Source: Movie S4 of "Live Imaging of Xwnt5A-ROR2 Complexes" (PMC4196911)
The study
The authors make an EGFP-tagged Xenopus Wnt5A and image it live, alone or with the mCherry-tagged co-receptor ROR2, in dorsal marginal zone (DMZ) explants. These are pieces of gastrula tissue, cut out at stage 10.25, that undergo convergent extension.

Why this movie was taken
It belongs to the imaging of the co-receptor without added Wnt5A, at the end of gastrulation (stage 12). ROR2-mCherry mRNA (40 pg) was injected into the two dorsal blastomeres of eight-cell embryos. Red should be ROR2-mCherry. A green channel is also shown, but the caption does not name it; it may be the membrane marker Gap43-GFP, which is in the paper's construct list, but this is unsure. Yellow or orange is overlap of the two channels. Spinning disc microscopy, single panel, room temperature; optical sections 0.5 µm apart, taken every 20 s for 2 min (7 frames; clock at top left). A scale bar is shown, length not stated.

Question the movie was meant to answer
Where is ROR2-mCherry in these cells, how is it distributed, and does this change over two minutes?

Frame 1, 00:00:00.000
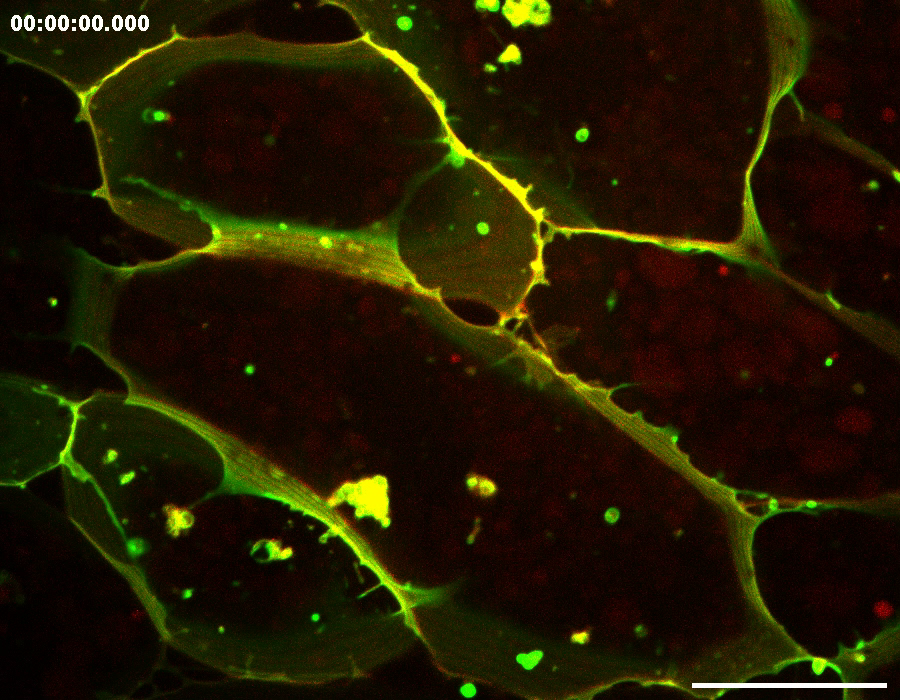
These are dorsal marginal zone cells late in gastrulation. In this tissue, mesodermal cells normally elongate, grip their neighbours with protrusions and intercalate, narrowing and lengthening the body axis. ROR2 is a single-pass receptor tyrosine kinase whose extracellular domain binds Wnt5A, and in Xenopus this pathway helps regulate convergent extension. With no Wnt5A added, the movie asks where the co-receptor resides and whether that changes within two minutes, although the explant may still make its own Wnts.

ROR2-mCherry is already at the plasma membrane, spread along most cell-cell contacts together with the second marker, probably Gap43-GFP. The cells look elongated and closely packed, with small gaps at some junctions and short, filopodium-like spikes along their borders. Where contacts slope through the optical sections they appear as broad, striped bands, so width and brightness there need not mean receptor enrichment. The cells at one edge carry relatively less ROR2, as expected from mosaic mRNA inheritance.

Inside the cells, large clusters contain both proteins, while many small vesicles carry mainly the second marker. The clusters could be endosomes or biosynthetic cargo; one frame cannot tell. Faint mCherry-channel discs filling the cytoplasm are probably autofluorescent yolk platelets.

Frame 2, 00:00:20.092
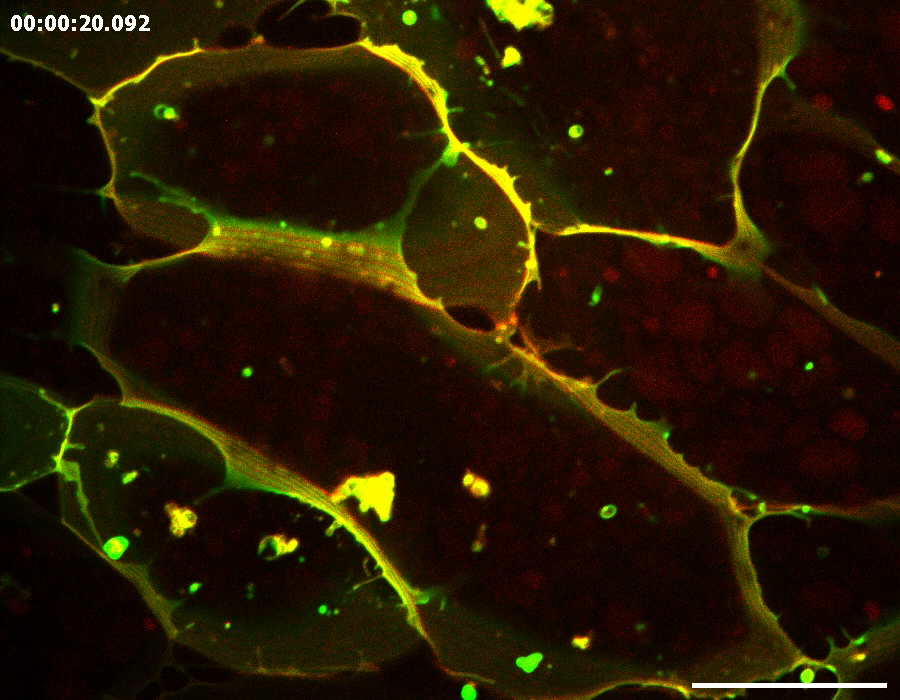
ROR2-mCherry stays on the plasma membrane for these 20 seconds, still spread along the same contacts with the second marker and not gathering into new patches. The receptor's distribution therefore looks steady at this timescale, although individual molecules could be diffusing or exchanging unseen.

The membrane carrying it is more active. Along the long contact between the large central cell and its neighbour, a filopodium-like spike now reaches further and curves, and the fine processes beside the small intercellular gap have rearranged, some visibly carrying ROR2. Inside the smaller cell near the ROR2-poor edge, a straight filopodium-like process standing off the inner border has also lengthened a little. Actin turnover probably drives this. At that cell's opposite side, a thin process has broadened into a ribbon, and the blurred body at its tip is now a sharp, round structure with both proteins inside; it may have swollen or simply moved into focus.

The large double-positive clusters barely move, while several small vesicles shift slightly. That argues against rapid bulk delivery from the clusters to the surface, but does not settle whether they are endocytic or biosynthetic.

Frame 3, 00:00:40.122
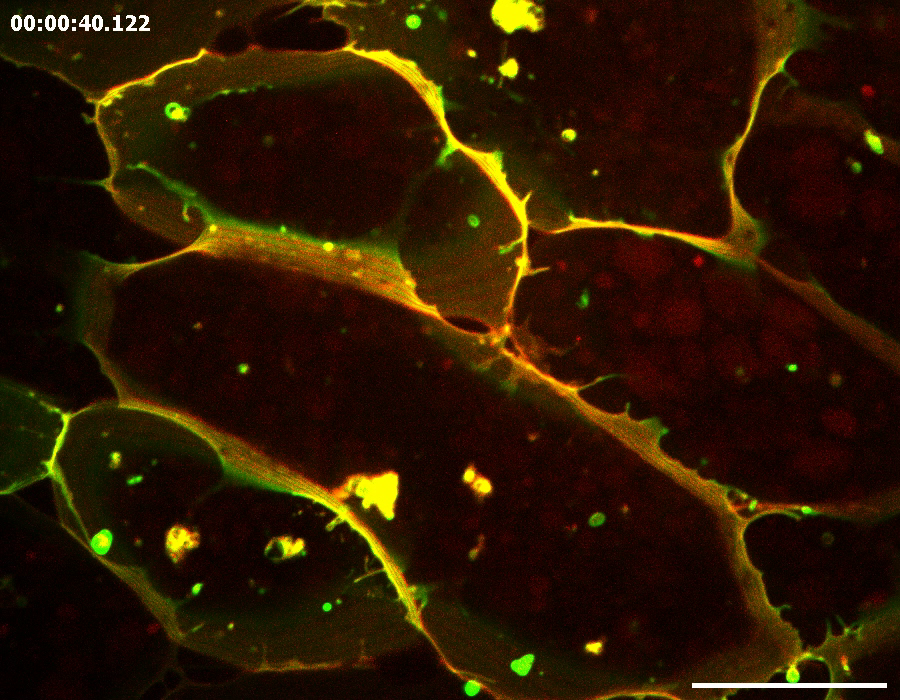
ROR2-mCherry still lines the same contacts alongside the second marker, with no new patches, so its surface distribution holds steady while the membrane remodels. Along the right side of the small central cell, short spikes have sprung up or lengthened, and some visibly carry ROR2. On the long contact below, the earlier filopodium-like spike persists in a straighter form, while a small sheet-like protrusion nearby has broadened, its edge showing mostly the second marker. Local actin assembly and retraction would account for changes this fast. The small intercellular gap has narrowed to less than half its starting width, perhaps as the neighbours close it, although the focal plane has also shifted: the faint border beside the small cell has almost vanished from the ROR2 channel while the second marker still shows it.

In the cell near the ROR2-poor edge, the ribbon is thinner again, so its broadening was transient. Its round body shifts along with the adjoining border and is no larger, which weakens the swelling idea. The large double-positive clusters stay put with only slight shape changes, while smaller vesicles shift a little, again without visible bulk delivery to the surface.

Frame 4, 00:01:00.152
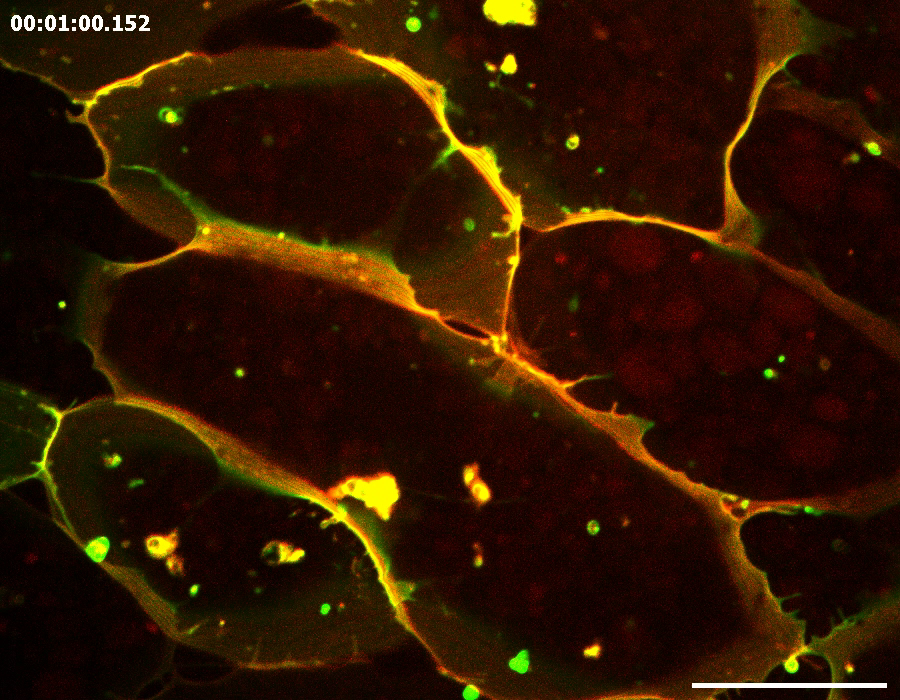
The cells are withdrawing some of the protrusions they had just made. On the right side of the small central cell, the rightward spikes have gone and one curled spike remains near the upper junction, leaving a thinner, straighter contact. In the lower-left cell, the straight filopodium-like process that stood off the inner border for the first 40 seconds is no longer visible. Local actin disassembly and retraction would explain lifetimes of tens of seconds; tension may have helped straighten the contact, though a focal shift could contribute.

The filopodium-like spike on the long contact persists, with ROR2-mCherry clearest at its base and the second marker reaching its tip. The small gap is at its narrowest, and the fine processes on its lower side have filled out into a small sheet.

ROR2 still lines the contacts without forming new patches. Its signal on the membrane is about half again as bright as at the start while the second marker fades, but the mCherry channel also rises in the cytoplasm. A change in fluorescence or detection therefore fits better than receptor recruitment. One double-positive cluster in the lower-left cell now resolves into a ring and a smaller body, by rearrangement or refocusing; the others largely hold their places, again without visible delivery to the surface.

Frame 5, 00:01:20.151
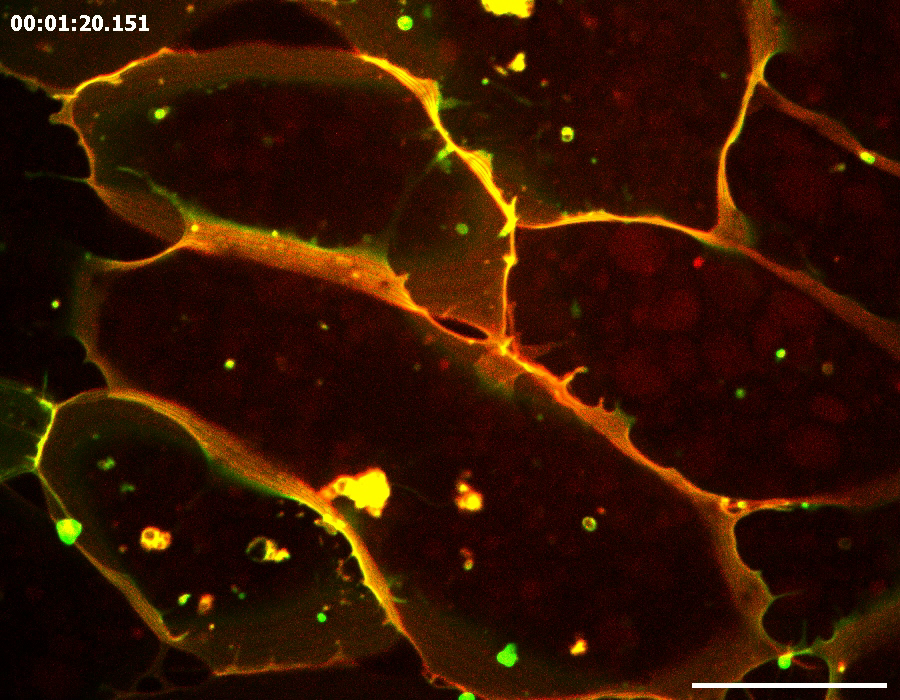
The cells keep turning over their protrusions while ROR2-mCherry holds its place along the contacts. The filopodium-like spike on the long contact has shortened into a hooked stub that carries ROR2, and the neighbouring sheet has shrunk, which fits local retraction after probable actin disassembly. Beside the small gap the lower processes have instead merged into a broader, ROR2-bearing sheet, so extension and retraction go on side by side; part of this could be a sloping face coming into focus. The gap is now slightly wider, so its earlier narrowing was not steady closure.

In the lower-left cell, the smaller double-positive body beside a ring-shaped cluster is no longer there, and a similar body lies farther away. It may have detached and travelled, perhaps along microtubules, or a different body may have come into focus. Such mobility would suit endosomes but does not prove it.

The same cell's inner border has been toothed, with loops and puncta beside it, since the start; its teeth are now broader lobes, and the nearby loops and puncta still carry both proteins. These could be infoldings, protrusions cut across or trafficking vesicles. Their early presence argues against a fresh burst of ROR2 internalisation.

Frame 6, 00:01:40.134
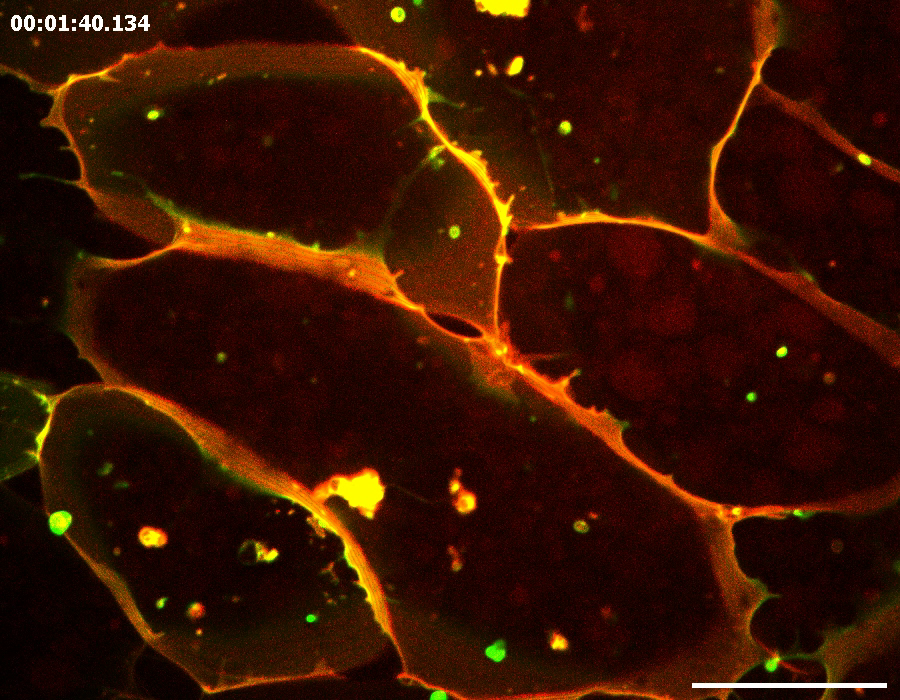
The neighbouring cells let a small space reappear at one corner while ROR2-mCherry stays spread along their borders. Where the small central cell meets its two right-hand neighbours, a small dark opening shows again after being almost shut 20 seconds ago; a similar one was there at 00:40 and 01:00. The corner therefore seems to open and close, or to move in and out of focus, and this need not be a new loss of adhesion. The older gap below has widened further.

Protrusions keep turning over: the hooked stub on the long contact is now a short, broad-based spike, while a fine, straight process carrying ROR2 stands out more clearly near the older gap. Short spikes also line the small cell's upper contact, and the ROR2-bearing sheet below the gap persists.

In the lower-left cell, the lobed border persists while its nearby loops and puncta rearrange. The largest double-positive cluster remains joined to the border by a stalk, with a faint thread still running toward the next cluster. It may therefore be continuous with surface membrane rather than a free endosome, but overlap in depth could look the same.

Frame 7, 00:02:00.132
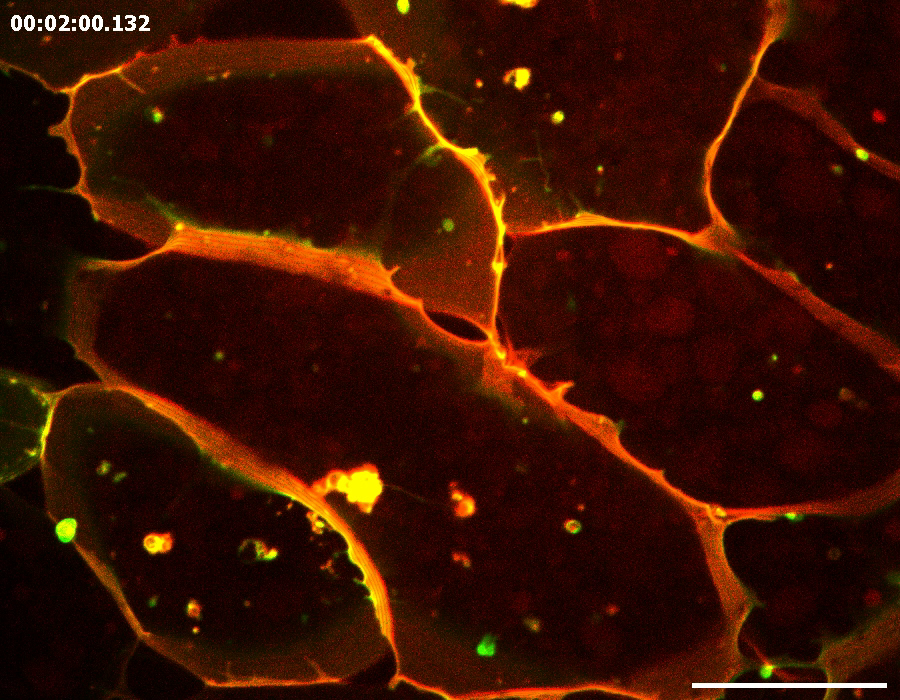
The cells keep reshaping their membrane while ROR2-mCherry stays spread along the contacts. The older gap has reopened to about three-quarters of its starting width, so its narrowing was reversible. A thin slit also shows beside the junction at its end, and the upper corner opening persists as a narrow space. Beside the gap, the single straight process has given way to a short, broad, ROR2-bearing fan, and the neighbouring spike now ends in a hooked tip. Farther along that contact, a row of small spikes has smoothed into a rounded bulge. Actin turnover probably drives this exchange of shapes.

In the large central cell, one vesicle has kept its ring shape from the start, suggesting a membrane-bounded compartment; mCherry signal now shows in it as well as the second marker. The largest double-positive cluster still reaches the border through a lobed stalk, leaving its identity open.

Over two minutes without added Wnt5A, ROR2 therefore remains a largely uniform surface pool, with some in internal compartments. The mCherry channel brightened on membrane and in cytoplasm alike, so this movie's intensities cannot measure receptor gain. Slow trafficking or balanced exchange would not show here.

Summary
These late-gastrula DMZ cells hold ROR2-mCherry, a Wnt5A-binding co-receptor, along most of their contacts, where neighbours meet and, in convergent extension, normally pull past one another. From 00:00 to 02:00 the receptor formed no new surface patches, while the membrane carrying it kept remodelling. By 00:40 the cells had raised spikes along the small central cell and broadened a sheet on the long contact below; by 01:00 many of the spikes had gone, with a straight filopodium-like process in the lower-left cell, and by 01:20 the sheet had shrunk. Beside the intercellular gap, fine processes merged into a ROR2-bearing sheet by 01:20. Local actin assembly and retraction probably drive this, though actin was not labelled. The gap narrowed to about a quarter of its starting width by 01:00, then reopened to about three-quarters by 02:00.

Inside the cells, large clusters carrying both proteins mostly kept their places, while smaller vesicles shifted. No bulk delivery to the surface was visible. The second marker faded by about a third, probably by bleaching, while the mCherry channel about doubled on the membrane and rose about 1.7-fold in the cytoplasm. A rise this widespread does not indicate receptor recruitment; its cause is unknown, but light-driven conversion of the other fluorophore, known for GFP (PMC4493561), or changed excitation are possible. Focal shifts limit some readings.

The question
ROR2-mCherry sits mainly at the plasma membrane, spread fairly evenly along contacts and into many protrusions, with a smaller part in internal clusters shared with the second marker. The cells at one edge carry less, probably from mosaic mRNA inheritance. The pattern is already present at 00:00 and is still there at 00:40, 01:00, 01:40 and 02:00, despite membrane remodelling.

The movie answers location and overall distribution clearly, at this resolution. It answers change only partly: no large redistribution occurred in two minutes, but balanced exchange, slow trafficking or nanoscale clustering would be missed, and the drifting intensities cannot give receptor amounts. In the study's companion movie at the same stage with Wnt5A-EGFP, contacts carry discrete double-positive clusters, which are absent here. That fits work in other Xenopus tissue, where ROR2 is uniform without Wnt5a and clusters with it (PMC6821757), although one movie of each is not a controlled test.

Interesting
1. Some protrusions carry relatively little ROR2: at 00:40 the sheet edge, and at 01:00 the spike tip, show mostly the second marker. ROR2 may enter new membrane late or be held at contacts. Confidence is low, because thinness, channel timing or a focal offset between channels could mimic this. Test with simultaneous two-colour imaging and a control membrane protein in mCherry.

2. The largest double-positive cluster appears joined to the border by a stalk throughout, clearest at 01:40 and 02:00. It could be a surface infolding or a neighbour's protrusion rather than an endosome. Confidence is low, because overlap in depth could look similar and the cluster is too bright for its contents to be compared. Test with a membrane-impermeant dye, Rab5 or Rab7 markers and electron microscopy.

3. The gap between cells narrows by 01:00, then reopens by 02:00, and a nearby corner also opens and closes, suggesting fluctuating adhesion or tension at the junction. Confidence is moderate for the shape change, low for the cause. Test with full z-stacks, cadherin and myosin reporters, and laser ablation.

